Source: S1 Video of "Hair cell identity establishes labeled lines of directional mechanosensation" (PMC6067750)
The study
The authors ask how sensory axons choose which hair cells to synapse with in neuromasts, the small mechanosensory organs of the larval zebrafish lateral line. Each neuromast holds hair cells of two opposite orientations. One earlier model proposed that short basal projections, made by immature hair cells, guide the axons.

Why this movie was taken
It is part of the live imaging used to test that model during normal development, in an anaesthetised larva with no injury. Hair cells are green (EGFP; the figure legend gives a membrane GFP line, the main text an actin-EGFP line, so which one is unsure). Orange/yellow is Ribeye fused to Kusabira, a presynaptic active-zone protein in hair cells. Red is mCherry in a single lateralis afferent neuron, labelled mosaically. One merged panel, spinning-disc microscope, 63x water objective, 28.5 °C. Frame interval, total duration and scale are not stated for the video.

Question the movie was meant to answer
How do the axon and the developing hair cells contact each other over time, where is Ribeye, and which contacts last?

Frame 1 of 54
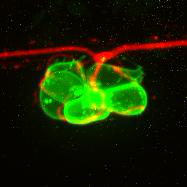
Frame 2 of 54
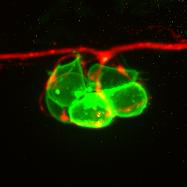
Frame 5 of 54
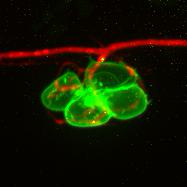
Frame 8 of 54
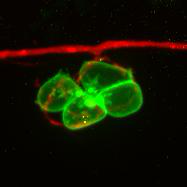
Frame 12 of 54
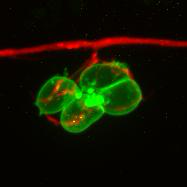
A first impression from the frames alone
The upper cell may be the fifth body after it crossed the axon stem, making the left and upper cells a rearranged sibling pair. Seen: two faint bodies overlap left of the stem in frames 1-2. One lies over the stem and beside the upper cell in frame 4. In frame 5 two nested outlines share the upper position, and by frame 7 one large faint cell remains there. A bright EGFP dot at the nested outlines in frame 5 lies close to the small apical spot assigned to the upper cell from frame 7. The left and upper cells are then the two with small apices. Inference: the notes say the fifth body vanished and the upper cell stayed. Equally, the mover could have become the upper cell while the earlier occupant was lost or hidden. The left and upper cells would then be separated siblings, and the axon's final choice of left over upper would be a choice between siblings. Against this, the ragged fringe at the upper cell's far end seems continuous through frames 1-13.

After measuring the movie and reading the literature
A fifth cell passes through, then vanishes
In one sensory organ a faint fifth cell swings across early in the movie and overlaps the upper cell, but the upper cell's own outline can be followed throughout while the visitor's outline shrinks from view, so the upper cell is probably not the visitor.

The tests that would settle this, z-stack continuity, a lineage mark and bundle orientation, cannot be run on a projected movie. Everything below concerns one crossing in one neuromast.

The first reader asked whether the upper hair cell is really a fifth cell that crossed the axon stem, which would make the left and upper cells separated siblings.

The crossing is seen. Frames 1-2 show two faint overlapping cells left of the stem, one with a ragged basal projection and one smooth. By frame 3 the smooth one has left the lower left and bridges toward the upper cell, while the other stays. In frames 4-5 its rounded front lies inside the upper cell's outline. Red is near zero along that front in frames 4-6, and ridges exceed a control cell in frames 4-5.

The replacement is not supported. The upper cell's outer edges never step by more than 4 pixels in frames 2-8, while the inner arc sinks from y 72 to 78 and has no clear trace in frame 7. In frame 4 the visitor's rear still shows between the two cells, so the arc is its front. A swap would need its edge to jump about 28 pixels onto the old outline while the old cell shrank by 20. The dot in frame 5 is not the upper apex: that spot lies near (90,90) from frame 2 to 16, and both are present in frame 5.

Some results cut the other way. The visitor moved far between frames 2 and 3. Hair cells pivot about their apices (PMC7806267), so the spot is not proof. Weak ridges at control level remain in frames 8-10, and five apical peaks appear in frames 17-20, so the visitor may be hidden rather than dead. I see four bodies in 16 sampled frames from 7 to 50.

In S2, a faint green body, or several, appears in frames 3-7 and is gone by frame 8, while eight residents stay to the end. Its identity is unknown. It shows only that a transient body need not replace a resident.

The left and upper cells may still be a pair: both are dim with basal projections, the early-maturity stage of Dow 2015. Kinship is untested.

Fig 2D shows the overlapping cells, but the passages read and Fig 6 do not discuss a fifth cell. Known sibling inversions are paired rotations (PMC10259515). What remains is one unpaired passage, of unknown cause and fate.

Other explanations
1. Swap: Q becomes the upper cell and the former occupant is the shrinking arc (about 12%). Needs Q's right edge to go from ~108 to 136 (28 px; ~8 px in each neighbouring step) in f4-5 while the occupant's retreats from 134 to 114, and Q to land on the old outline and fringe. For: Q's large f2-f3 move; possible ownership of the (90,90) apex.
2. Q survives hidden beneath the rosette (included in the 80%; perhaps a third of it). For: five apical peaks in f17-20 and weak ridges in f8-10. Against: four bodies in all sampled later frames and four bright apical spots at the end.
3. No fifth cell, only overlap or bleed-through (under 5%): against, red near zero along the arc in f4-6.
4. Left and upper are a same-stage pair without any crossing (about 50%, independent of Q). Both dim with basal projections in f1-2, the early-maturity stage of Dow 2015. Final wrapping of left and lower, not upper and right, fits but does not show kinship.
5. Q is a phagocyte carrying green membrane (about 10%): no marker to test it.

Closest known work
Nearest opened: PMC10259515. Sibling hair cells invert by rotating up to 180 degrees about their own centre, about half of pairs. Same: young hair cells move locally. Differs: two cells move together on mirror-image paths; here one body leaves its neighbour, crosses the stem and is lost from view. That, in one neuromast, is all that is left as new.
PMC7806267 (opened): Rock and Roll; cells swap while the apical tip pivots. Explains a body swinging about a fixed apex; it is a sibling swap.
PMC4441055 (opened): rearranging cells are dim, apposed to a sibling and lack projections; early-maturity cells have them. Used for staging.
PMC7820375 (abstract only): macrophages enter neuromasts after neomycin injury; no injury in S1.
PMC5935481, PMC2637426 (abstracts only): an afferent selects one orientation.
None of ten title-and-abstract searches returned a single hair cell crossing and vanishing; this does not prove absence.

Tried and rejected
Red bleed-through as the inner arc (rejected f4-6; unresolved f3). Bleaching as the cause of its loss (upper-cell brightness steady f4-7). The f5 dot as the upper apex (two peaks in f5). Apical-spot continuity as proof by itself (not accepted). Ridge detection with a control cell: above control in count only in f4-5. S2 silhouette detector: body found in f3, f5, f6 (1985, 266, 507 px), nothing in f8-16, but it missed f4 and f7 where the body is visible, so its negatives are weak. S2 f1-2 are saturated at the centre, so the origin of that body cannot be traced.

